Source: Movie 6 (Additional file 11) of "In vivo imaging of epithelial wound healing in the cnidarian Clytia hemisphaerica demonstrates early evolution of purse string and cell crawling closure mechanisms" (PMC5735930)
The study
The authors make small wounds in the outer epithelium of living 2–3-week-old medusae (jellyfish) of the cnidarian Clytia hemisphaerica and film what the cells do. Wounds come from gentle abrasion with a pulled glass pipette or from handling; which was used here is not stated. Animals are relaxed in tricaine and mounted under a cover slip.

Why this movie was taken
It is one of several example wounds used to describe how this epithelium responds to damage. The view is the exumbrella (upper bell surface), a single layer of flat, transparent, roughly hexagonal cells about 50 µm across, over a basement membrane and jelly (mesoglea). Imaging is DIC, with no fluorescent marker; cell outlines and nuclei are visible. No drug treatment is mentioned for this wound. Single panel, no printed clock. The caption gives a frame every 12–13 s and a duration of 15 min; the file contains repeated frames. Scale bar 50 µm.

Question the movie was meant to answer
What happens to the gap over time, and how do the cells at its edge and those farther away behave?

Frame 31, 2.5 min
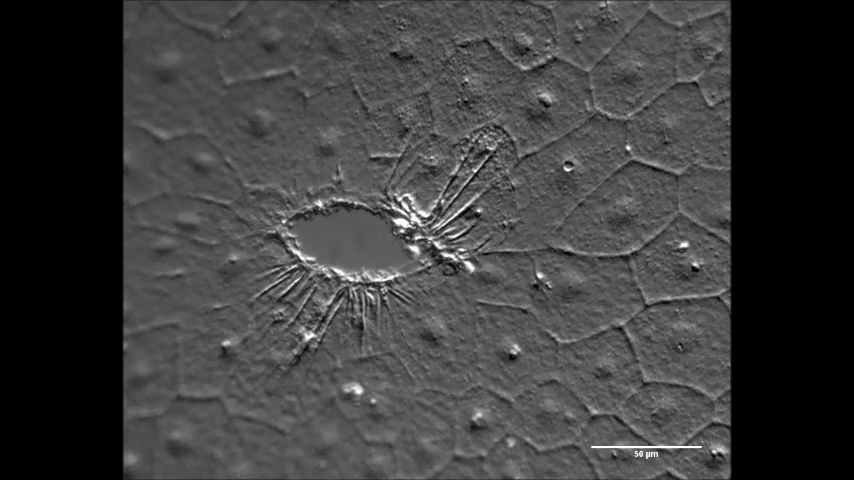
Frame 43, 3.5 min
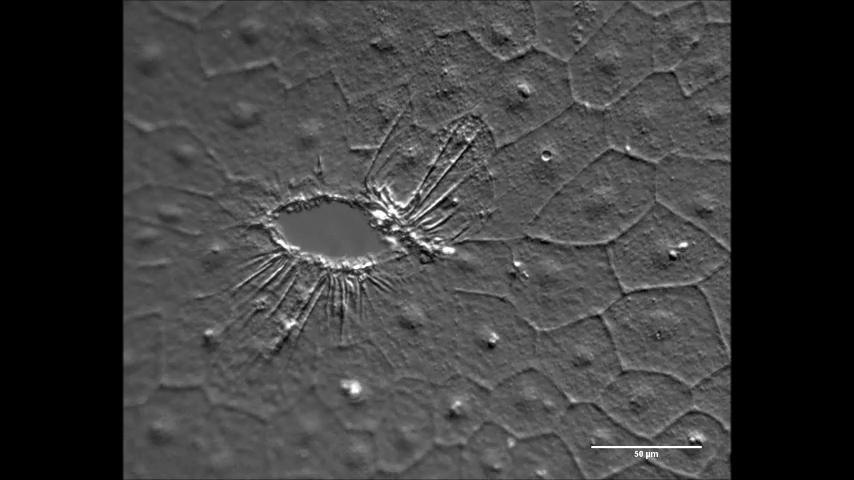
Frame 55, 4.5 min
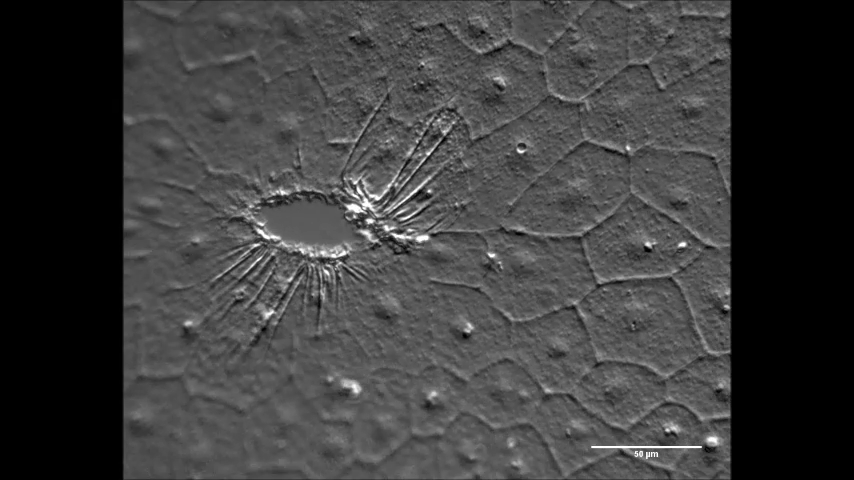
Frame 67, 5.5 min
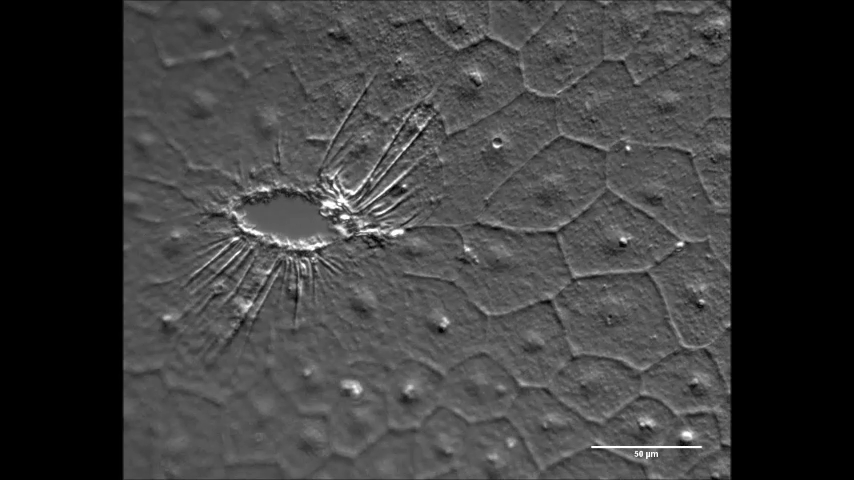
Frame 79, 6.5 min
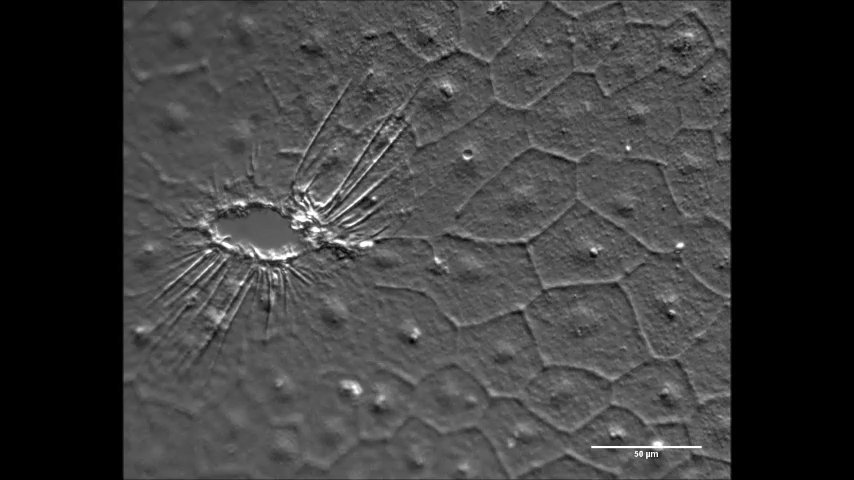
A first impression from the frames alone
Fold fronts travel much faster than the tissue and cross a cell border without bending. Seen: a faint fold about 25 µm long at 2.5 min is about 43 µm at 3.5 min, 50 µm at 4.5 min, 60 µm at 6.5 min and 70 µm at 8.5 min. The longest neighbouring fold passes 75 µm by 6.5 min and 90 µm by 10 min, running straight across the far border of the marginal cell. The tip advances up to about 18 µm in a minute, while marginal cell bodies on opposite sides approach by only 2-3 µm. Inference: the fold is a spreading mechanical instability and not material being dragged in. Because it ignores the border, the wrinkled object may be continuous under both cells, such as the basement membrane or the mesoglea surface, or the two cortices may be tightly joined by junctions. This would make the folds a map of where force travels and in which layer. Focus changes near 9-10 min affect the last lengths but not the growth before 8 min.

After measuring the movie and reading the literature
Folds outrun tissue as a jellyfish wound closes
As one small hole in jellyfish skin was drawn shut, the tips of the two folds measured moved outward several times faster than the skin moved inward; one appears to run across a cell border and the other probably follows one, and sideways squeezing of the skin is a likely but untested cause.

What could not be tested comes first: these label-free pictures cannot show which layer folds, what force makes it fold, or whether a threshold is crossed ahead of the tip. The measurements come from two folds in one wound.

When this hole in the jellyfish's outer skin is drawn shut, straight folds radiate from its edge. The first reader saw tips run outward much faster than tissue moves; this held in 2 of 2 folds. With drift removed, the tip of left fold A advanced from 31 to 59 um between pictures 5 and 15 of 31, while nearby landmarks moved only 4-10 um over pictures 0-15. Points tested ahead of the tip had no ridge beforehand, and contrast rose smoothly on arrival. Sharpness was nearly steady for most of this growth and control lines stayed flat. Absolute speeds are uncertain: each picture is repeated six times, and Methods and Fig 7b imply a clock 2-2.5 times faster.

The claim that folds ignore cell borders is not supported as a rule. Fold A crosses one border (1 of 2). Fold B ends at a three-cell corner where the authors traced a cell edge, so it probably follows a junction. Both readings are by eye.

Passive wrinkling is the likeliest cause, but inferred: tissue pulled towards a shrinking hole has too much circumference and buckles. Two second-tier nuclei flanking fold B came 21% closer, about half of that before B reached their level, while radial spacings did not shrink. Three results speak against a simple squeeze front. A short lateral pair beside the fan did not shorten. Spacing across B stayed flat while its tip advanced. Closure was lopsided. Distant pairs varied by -10 to +8%, and no control covers the second half.

By eye, folds appear in 4 of 5 other movies and fade during relaxation in Movie 2; they are missing with blebbistatin, where contraction is also missing. Tip speed was not measured there, and no second-tier crossing was seen. Phalloidin rays in Fig 7e fit folded cortex or actin bundles.

The paper shows these folds in Fig 7b,c and names puckers elsewhere, without measuring them, and says cells behind the margin keep their shape. Its upper pink example cell appears to differ between Fig 7a and b. Two later Clytia papers gave no fold measurements in passages read. Travelling buckles are known elsewhere (abstract). The decisive test is a labelled z-stack with many cell pairs tracked ahead of tips.

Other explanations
Not mutually exclusive. 1) Basement membrane or mesoglea surface is the main folded layer (about 20%). For: A stays straight across a border. Against: DIC does not separate layers; puckers also form in Movie 8, where the authors identify a torn membrane.
2) Actin bundles assembling along lines of tension (about 20%). For: phalloidin rays around a closed wound in Fig 7e; lateral shortening confined to the fold zone; absence with blebbistatin. Against: relief-like bright/dark pairs of growing amplitude. Folded cortex would also stain.
3) Existing cell border becoming visible or folding (B's outer part about 50%; A's about 10%). For B: checks. Against for A: enters the cell interior.
4) Focus or detection artefact (about 3%). Against: growth to idx12 at nearly steady sharpness, flat controls. Partial weight after idx16, when focus and stage changed.
5) Material dragged along the fold (under 3%): nearby landmarks move inward by 4-10 um.

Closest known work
Nearest opened: PMC5735930 (source): same folds, called puckers in another wound; no tip growth or relation to borders. What is left as new is the tip-versus-tissue speed in 2 folds of one wound and the approach of one nucleus pair. PMC13329811 (Clytia 2026, passages opened): marginal cells signal mechanically to submarginal cells, changing actin; the passages returned contain no fold measurement. PMC10620158 (Clytia 2023, passages opened): 'areas with obvious folded tissue' avoided in actin measurements. Not opened, abstract openings only: PMC9187723 (propagating furrow by buckling in Drosophila), PMC5520158 (wrinkles of thin sheets on soft substrates), PMC4309897 (gap-edge contractility).

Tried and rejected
Automatic ridge path jumped to other folds near the base; its tips for A after idx10 and for B were discarded and re-measured from points further out. There the ridge at 30 um for A is lost after idx16 for the same reason. Tips beyond about 75 um are limited by the image edge. Automatic gap area failed after idx12 and is not used. The displacement map uses the right side as reference and has few landmarks on the defocused left. The same-pair control for shortening stops at idx15. Searches for radial wrinkling around wounds found no direct precedent; this does not prove absence.

